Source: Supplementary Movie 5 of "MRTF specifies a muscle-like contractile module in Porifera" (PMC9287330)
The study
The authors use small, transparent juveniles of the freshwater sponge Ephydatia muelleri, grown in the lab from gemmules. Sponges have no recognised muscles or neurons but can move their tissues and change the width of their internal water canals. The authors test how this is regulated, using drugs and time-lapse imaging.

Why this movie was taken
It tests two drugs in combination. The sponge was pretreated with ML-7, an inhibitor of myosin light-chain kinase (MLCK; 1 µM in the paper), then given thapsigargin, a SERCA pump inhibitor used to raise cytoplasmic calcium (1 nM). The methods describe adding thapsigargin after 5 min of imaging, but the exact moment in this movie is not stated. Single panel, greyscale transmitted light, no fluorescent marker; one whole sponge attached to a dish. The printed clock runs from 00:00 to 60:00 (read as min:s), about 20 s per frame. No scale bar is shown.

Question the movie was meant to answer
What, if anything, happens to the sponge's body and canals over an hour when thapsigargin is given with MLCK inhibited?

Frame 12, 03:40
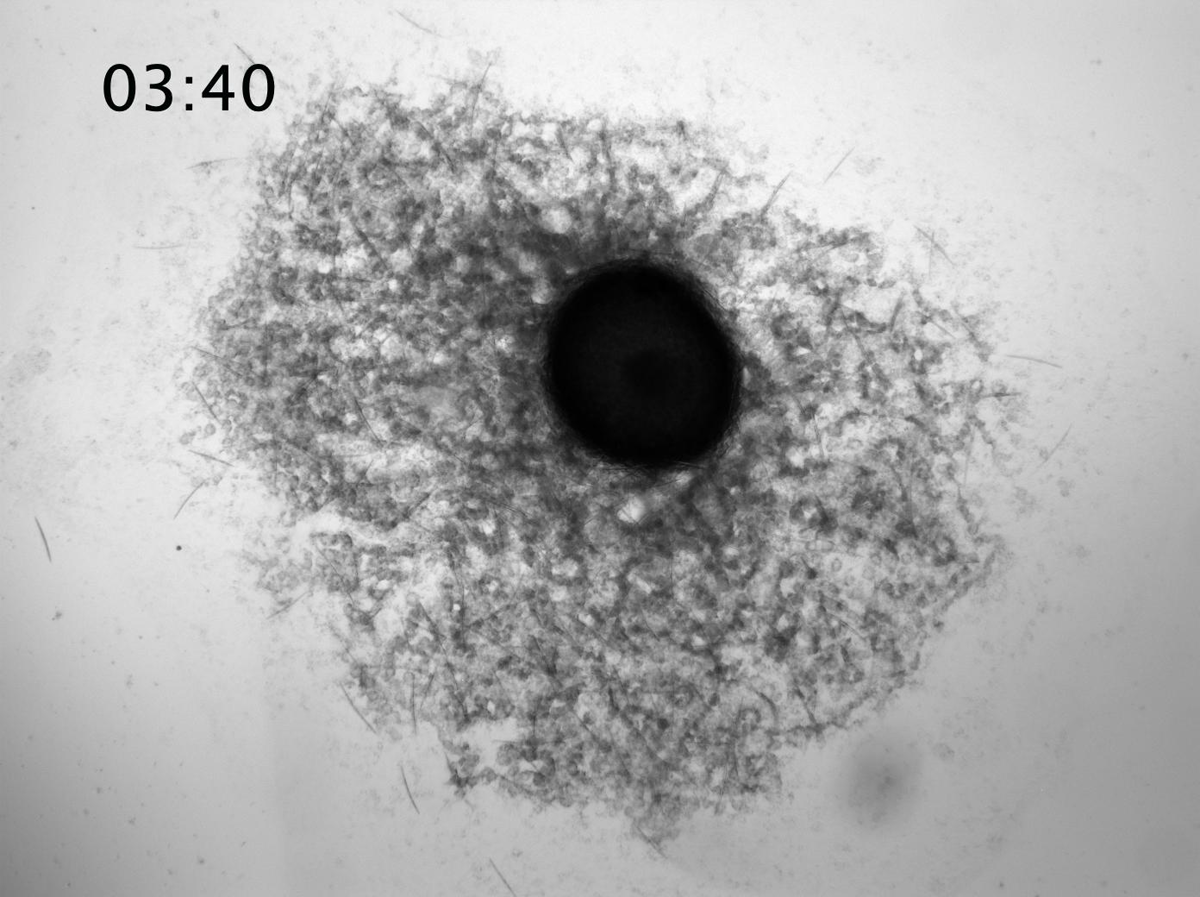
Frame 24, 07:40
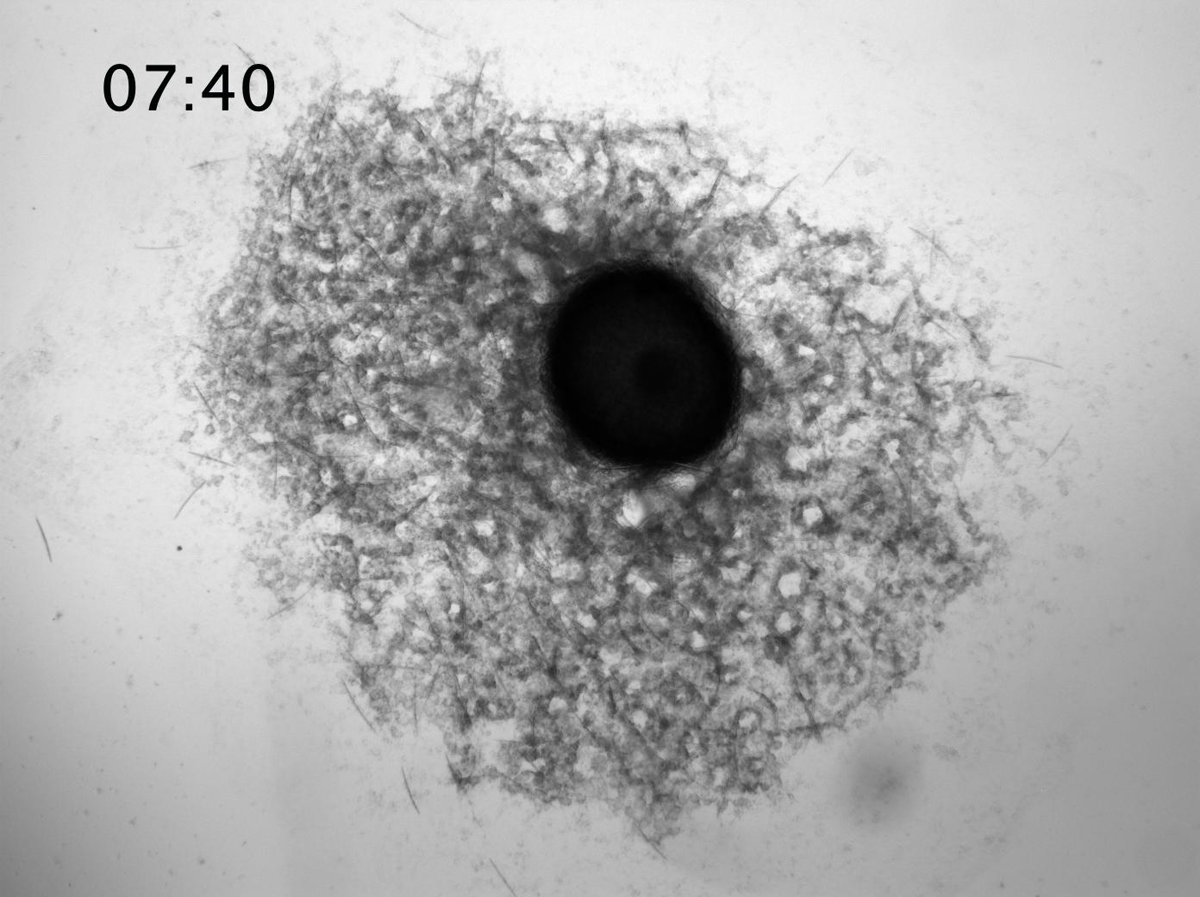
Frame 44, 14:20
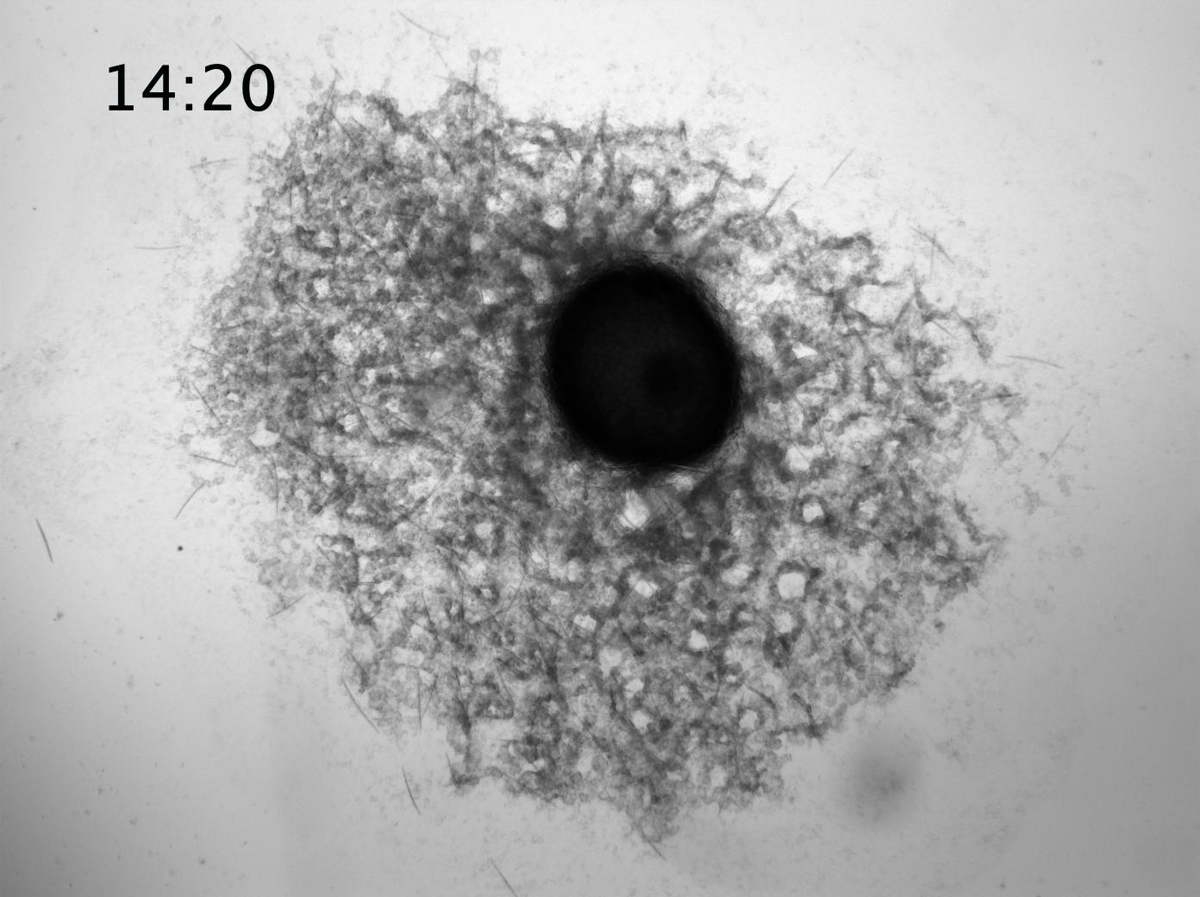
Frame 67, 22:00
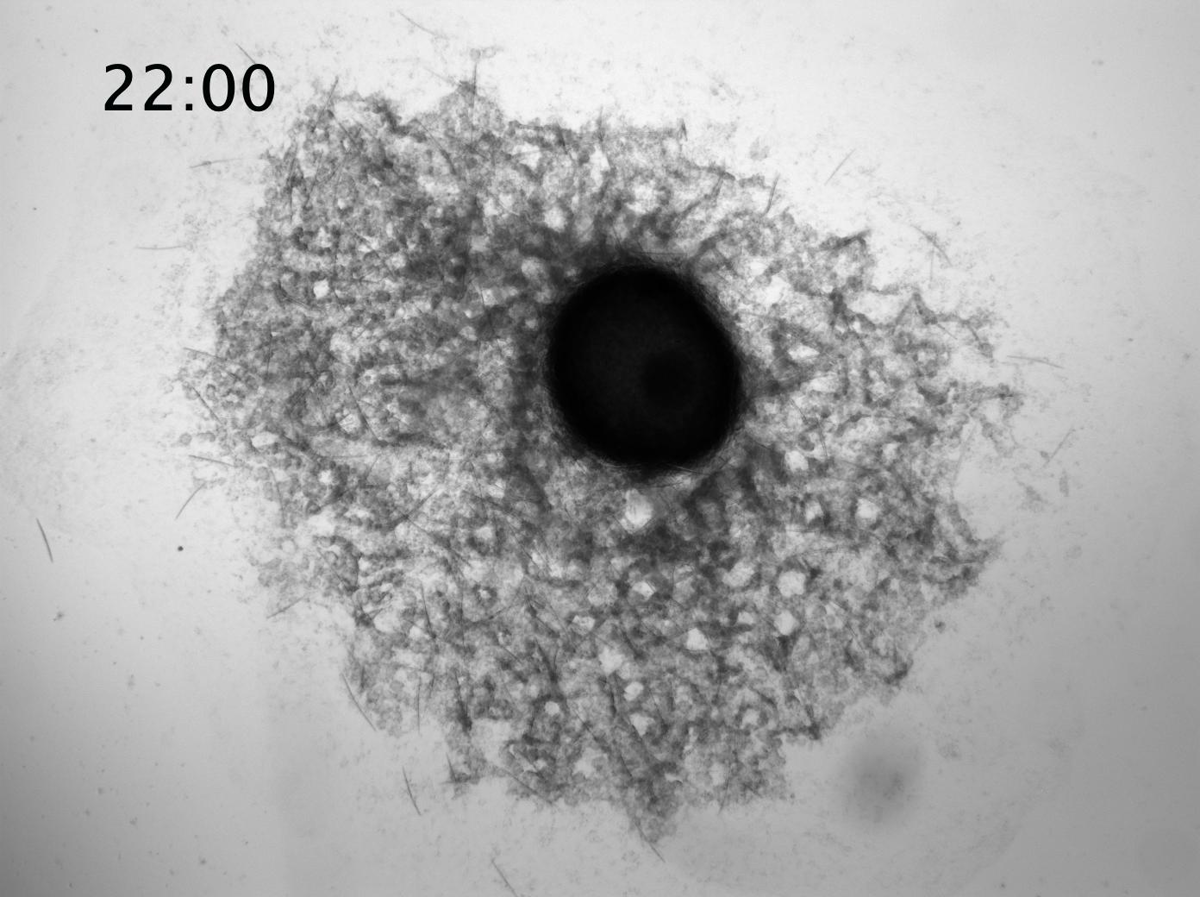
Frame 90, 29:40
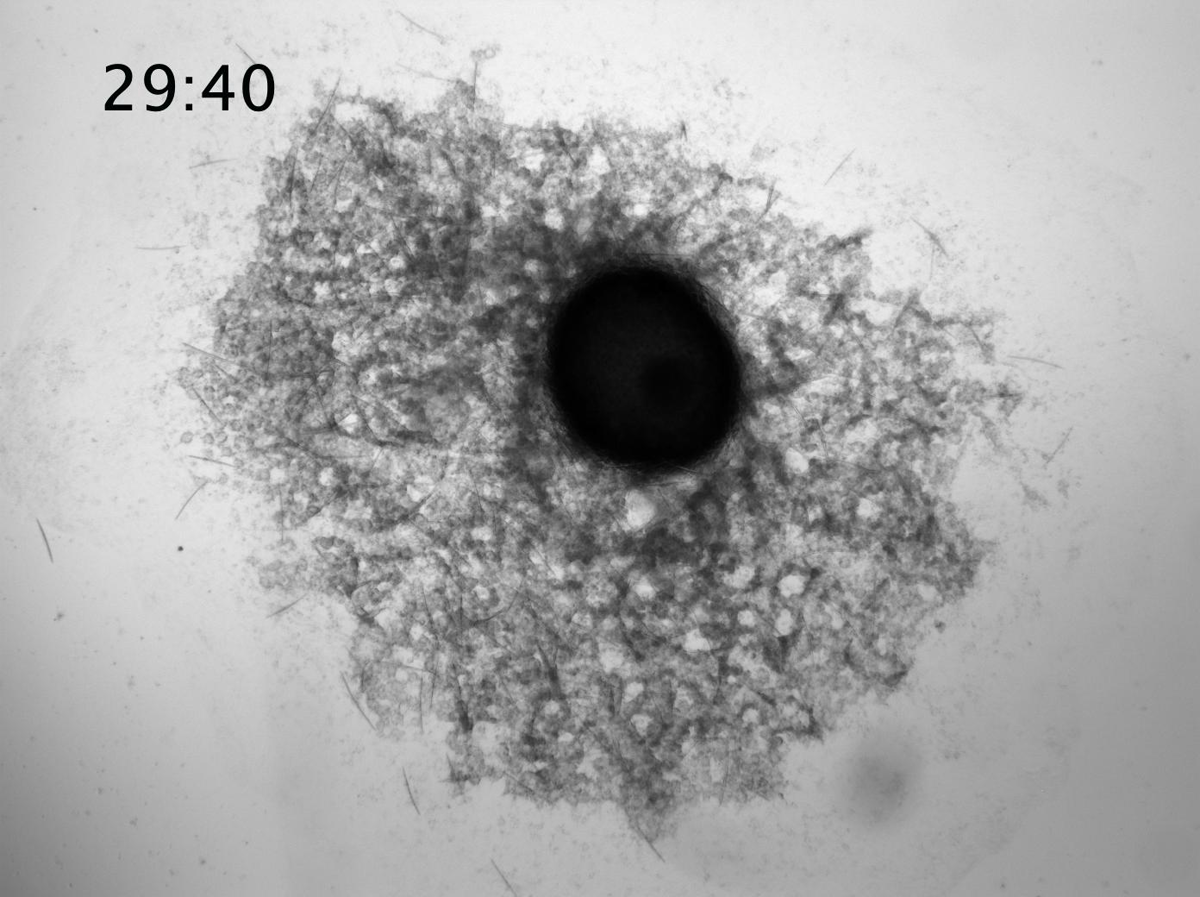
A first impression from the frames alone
One tubular channel grows longer and better defined while the rest of the canal system only exchanges space locally. Frames: a pale, lobed spot beside the husk at the start gains a smooth-walled arm that runs along the husk. By about frames 139-181 it looks like a tube with a rounded bright end and faint fine lines in its wall. Most other lumens fluctuate or lose clarity, but this one changes in the same direction for most of the hour. Inference: it could be a main excurrent canal slowly filling, or a collapsed or flattened osculum inflating, because its wall tone is lowered by ML-7 while chambers keep pumping. The fine lines could be spicules, wall folds or actin bundles. The background does not mention such a structure.

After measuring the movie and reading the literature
A canal beside the gemmule husk slowly widens
In one sponge whose main contraction enzyme was inhibited, the outer edge of one pale canal beside the old gemmule shell moved away from the shell in two steps over an hour, but many other spaces in the same sponge also grew, and the cause was not tested.

The sponge was treated with an MLCK inhibitor and then thapsigargin. The first reader picked out a pale tube at the lower-right edge of the gemmule husk that seemed to lengthen while everything else fluctuated. The tests that would settle what it is (flow, depth, ML-7-only and untreated hours) cannot be run on this material.

The tube is there. A bright window below the husk joins a pale arm that hugs the husk, with fine lines in it. The distance from husk edge to the arm's dark outer border rises from 19.5 to 38.5 px. Background and husk are nearly still, sharpness is stable and lamp dimming was normalised. In 3 of 24 sectors round the husk, all at this position, the border moves outward equally in forward and backward tracking. Length and lumen width were not measured.

Several results count against the description. Growth is fast at about 4-10 min, flat to about 24 min, then slow. The early step is shared: tissue round the husk moves outward in 21 of 24 directions. The late step agrees in both tracking directions only at 60-75 deg. The arm's texture does not become smoother, and a control patch brightens as much. The tube is not unique: 22 of 59 persistent windows rise over the hour, and its bright end ranks 20th and does not rise after frame 60 by local contrast.

I favour a pre-existing, probably excurrent canal opening locally, perhaps helped by tissue shift: late on, tissue above and to the upper right moves toward the husk and tissue at the lower right moves away. A height change in one focal plane remains possible. An inflating osculum is unlikely: no free chimney is seen, and similar lined lumens lie beside the husk in Movie 1. By eye, 0 of 4 other movies repeat it. 

The paper reports that thapsigargin did not induce contraction after ML-7 and plots excurrent canals narrowing to about 0.7. Its hand-drawn 60-min mask appears to include a streak here, absent at 0 and 30 min (by eye). If right, the authors drew this canal as excurrent without comment, against their averaged curve. Nearest known is the paper's own Supplementary Fig. 2, slow excurrent widening with para-amino blebbistatin; ATP also dilates excurrent canals, and canals within one sponge vary strongly.

Verdict: a real local change of one canal in one sponge, not unique, cause untested.

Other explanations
1) Passive tissue shift past a fixed husk (about 25%, may act together with opening). For: early outward shift in 21 of 24 directions; late, tissue above and upper right moves toward the husk by 5-14 px while lower right moves away 1-5 px. Against: early tissue shift at 45-75 deg is 4-6 px, less than the roughly 8 px border move; patch noise is several px. 
2) Local height or focus change, or overlying chambers moving off (about 17%). For: one focal plane; contrast appears early. Against: the border itself moves; sharpness stable. 
3) Collapsed or flattened osculum inflating (about 5%). For: pale wall, fine lines. Against: no free tip or chimney; similar lumens in Movie 1. 
4) Drift, lamp change or splice (<3%): checks.
On cause, separate from the above: spontaneous remodelling, a residual thapsigargin response (first step fits the stated 5-min addition, exact time unknown) and mechanical disturbance are all untested.

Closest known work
Nearest: PMC9287330 (source, opened), Supplementary Fig. 2: slow, sustained excurrent widening under a general myosin inhibitor. Same: slow widening near the husk with myosin activity reduced. Different: other drug, sponge-wide, with incurrent narrowing; in ML-7 sponges the averaged excurrent canals narrow. 
PMC11883242 (passages opened): high ATP gives rapid, sustained excurrent dilation in E. muelleri. Different: fast, sponge-wide, no MLCK inhibition. 
PMC3890488 (passages opened): inflation-contraction cycles and high variation in diameter changes among canals within one sponge. Different: stimulated cycles, not a slow hour-long change. 
Left as new: only that one canal beside the husk widened under ML-7 plus thapsigargin against the averaged trend, in one sponge. Five searches of open PMC titles and abstracts found no paper on this.

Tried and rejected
Drift, global focus loss, lamp decay and spliced frames tested and rejected. Growth depending on distance from the husk is weak: rho -0.28, p 0.03 over the hour; -0.18, p 0.16 after frame 60. A step near frame 63 in the window kymograph is not a whole-frame jump and was not pursued. One-way border tracking gives false shifts of about 5-13 px in sectors with no tube, so only sectors agreeing both ways are counted. Smoothness of the arm is a visual impression that the texture measure does not support. An overlay of the Fig. 4C mask was not run.

